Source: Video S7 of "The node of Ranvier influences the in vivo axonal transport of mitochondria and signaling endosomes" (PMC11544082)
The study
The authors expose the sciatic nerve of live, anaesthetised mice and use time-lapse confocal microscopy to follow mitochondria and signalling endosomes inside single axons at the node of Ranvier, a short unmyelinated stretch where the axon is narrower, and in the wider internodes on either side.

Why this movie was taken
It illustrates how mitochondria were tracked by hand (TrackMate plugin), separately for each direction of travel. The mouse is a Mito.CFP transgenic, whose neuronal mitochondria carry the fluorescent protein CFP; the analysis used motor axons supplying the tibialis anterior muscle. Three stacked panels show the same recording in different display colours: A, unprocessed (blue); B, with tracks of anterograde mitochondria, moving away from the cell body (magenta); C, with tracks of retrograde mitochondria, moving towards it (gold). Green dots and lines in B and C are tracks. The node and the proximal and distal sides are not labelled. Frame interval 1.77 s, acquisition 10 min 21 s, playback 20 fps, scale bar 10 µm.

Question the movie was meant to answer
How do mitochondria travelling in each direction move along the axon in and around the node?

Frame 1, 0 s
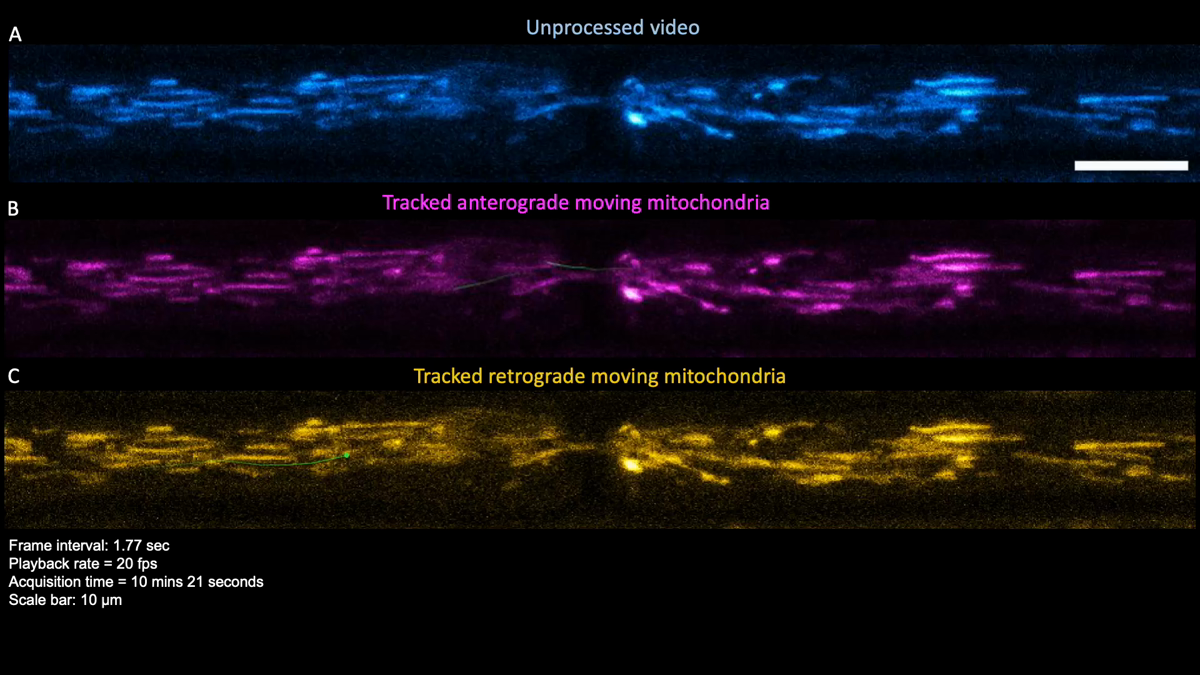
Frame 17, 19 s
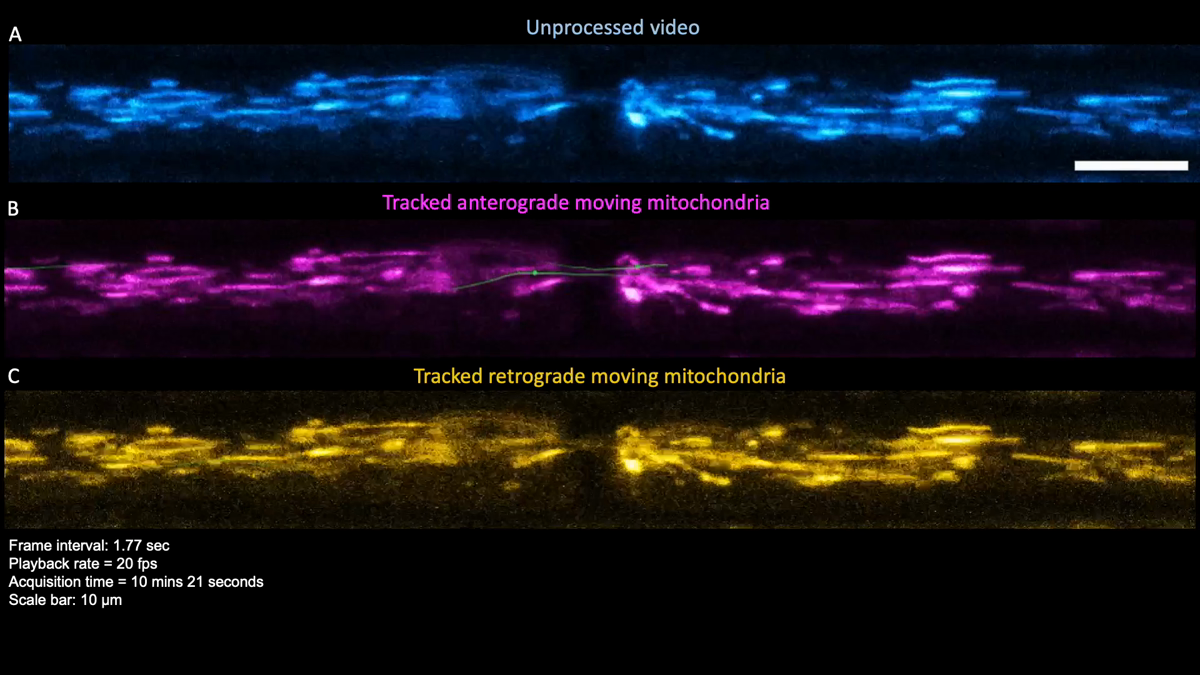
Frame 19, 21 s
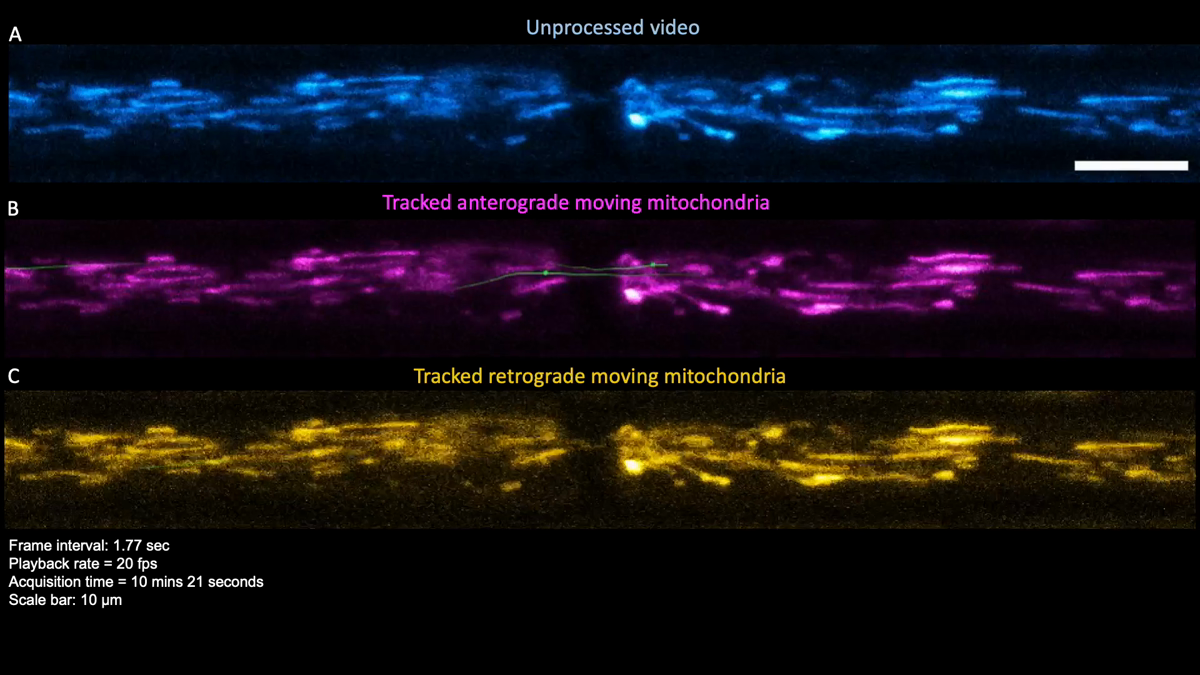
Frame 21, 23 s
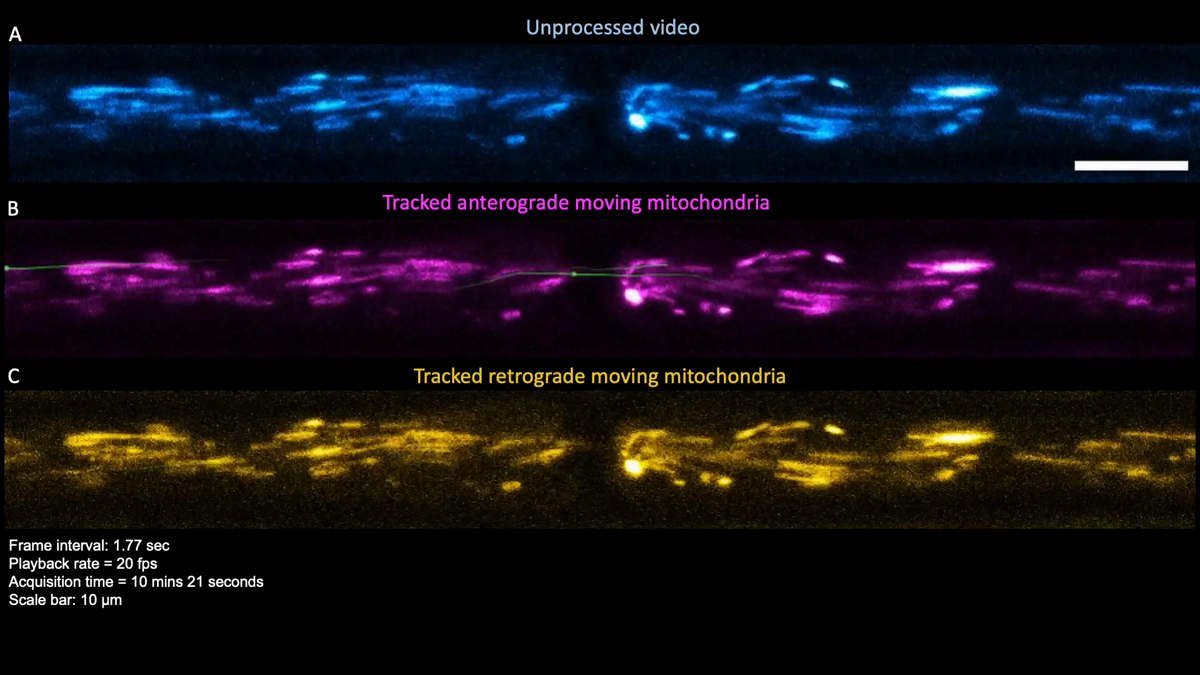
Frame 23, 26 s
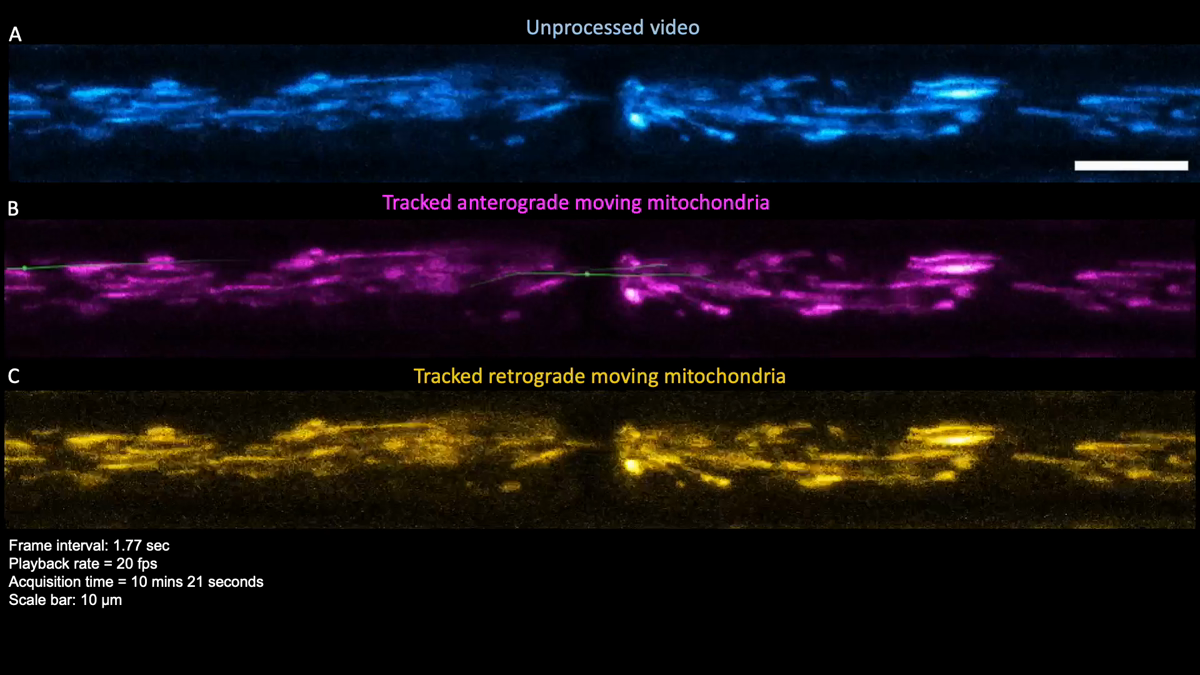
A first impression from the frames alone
Bright, rounded mitochondria stay on only the distal side of the node. Seen: compact, bright mitochondria sit at the distal lip of the gap from 0 to 621 s. They dim and recover in place, and nothing comparable lines the proximal lip, although roughly fifteen anterograde and ten retrograde mitochondria cross. The distal orientation follows from the track directions. Known: organelles, including lysosomes and retrogradely carried material, have been reported to gather in the distal paranode of large motor axons, so the asymmetry may be a general feature and not a quirk of this axon. Inference: retrograde cargo that hesitates before the constriction may seed the cluster, or it may be an anchored energy store or a holding site for damaged mitochondria. The rounded shape would fit damage, but rods seen end-on would also look round. No marked organelle is clearly seen joining the cluster, so recruitment is either slow or untracked.

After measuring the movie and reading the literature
Mitochondria pile up just past the node
In a living mouse motor axon, mitochondria sit more densely on the far side of a gap in the myelin than on the near side throughout ten minutes, which is the main distribution result the source paper already reports and plots.

What cannot be tested comes first: neither the cause of the cluster nor the health of its mitochondria can be read from these movies, and no mitochondrion was seen joining it.

What is seen is a distal excess. In this axon the band 2-8.5 µm beyond the gap carries 1.6-1.7 times the CFP of the matching proximal band in every frame sampled, after drift correction. It peaks about 4 µm from the gap and is gone by 8.5-20 µm. Tracks show that the dense side is distal.

The first reader's wording goes further than the pixels. There is one compact bright body, about 1.6 by 1.2 µm, among rods and unresolved signal, not a row of rounded mitochondria. Distal-internode patches are as bright, and about 11% of arbitrary positions along the axon show as large a contrast. The dimming and recovery follow whole-field brightness steps.

Three of three axons measured have the distal excess, but only S6 stands out from its own internodes (2.3-3.0 times, no arbitrary position matching); S2 is weak (1.3-1.4 times, 25-42% matching). The conclusion therefore rests mainly on the source paper, where it is a headline result: stated in the abstract, plotted for 16 axons (Figure 2) and repeated without tetanus-fragment injection (Figure S2). Proximal and distal internodes have equal diameters (Figure S1), so axon width is not the reason.

On mechanism, my check cut both ways. Retrograde mitochondria do slow in the cluster band before the node, 2.16 s/µm against 1.62 beyond the node, though with only 5 and 7 tracks. Yet no retrograde track ends in the band, whereas 8 anterograde tracks do. That agrees with the paper, which infers an anterograde source from a drop in anterograde flux and no change in retrograde flux. Crowding could produce the same track endings, since 7 retrograde tracks first appear there, so this is not proof. Anchoring and energy demand are already discussed by the authors.

A store of damaged mitochondria is the one reading not found in the paper. It rests on one spot in one axon, equally consistent with overlapping rods, and stationary lengths do not differ between the two sides (Figure S6). Verdict: a real distal accumulation, already reported and quantified by the authors, with an untested speculation attached.

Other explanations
1. Retrograde mitochondria hesitating before the constriction seed the pool (first reader), about 10%. For: hesitation is partly real. Retrograde tracks take a median 2.16 s/µm in the 2-8.5 µm band before the node (n=5) vs 1.62 after it (n=7), and anterograde tracks 1.26 in the same band (n=12); the paper's retrograde velocity dips near +3 µm (Fig S4D). This corrects my first reading by eye that they run through steadily. Against: slowing is not capture; 0 retrograde tracks end in the band, the longest dwell is in the gap (up to 4.97 s/µm, n=11), and retrograde flux is flat (Fig 6F). Very small n, and only completed tracks were timed. 
2. Holding site for damaged mitochondria, about 5%. For: one roundish spot 1.1-1.2 µm wide. Against: only moderately round (aspect 1.3-1.6), and it could be stacked or end-on rods; stationary lengths do not differ proximal vs distal (Fig S6D, 151 and 149 mitochondria), though those are whole internodes, not the cluster. No potential, pH or mitophagy reporter: untestable here. 
3. Focal plane or display artefact for the asymmetry, about 5%. For: brightness steps, patchy profile, 11% null here and 25-42% in S2. Against: S6 and the 16-axon profiles from z projections. It is the best account of the dimming and recovery. 
4. Anchored energy store (syntaphilin): untested; one option the paper lists.

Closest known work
PMC11544082 (source, opened): the same finding, quantified over 16 axons; what is left over is only the single compact spot in one axon. PMC3876979 (opened at keyword passages): saphenous nerve in vivo; no activity-induced accumulation near nodes and captions say none is apparent; different nerve, dye and question, no proximal/distal comparison seen. PMC6558672 and PMC13336771 (title/abstract only): mitochondria in peripheral nerve, function rather than distal bias. Older reports of distal juxtaparanodal organelles are known here only through the source paper's citations, not opened.

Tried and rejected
Blob-brightness trace on max RGB: saturates near 250, redone on summed RGB. First blob-shape measurement merged the whole cluster (10-19 µm2), rejected. S2 and S6 crops in a check were faulty (top of axon cut, green arrow included) and are replaced by a check. The first automatic node centre differed by movie; ratios are therefore given as a range. The claim that retrograde tracks cross the cluster without dwelling was dropped after a check. No search found a paper on rounded or damaged mitochondria at the distal node.

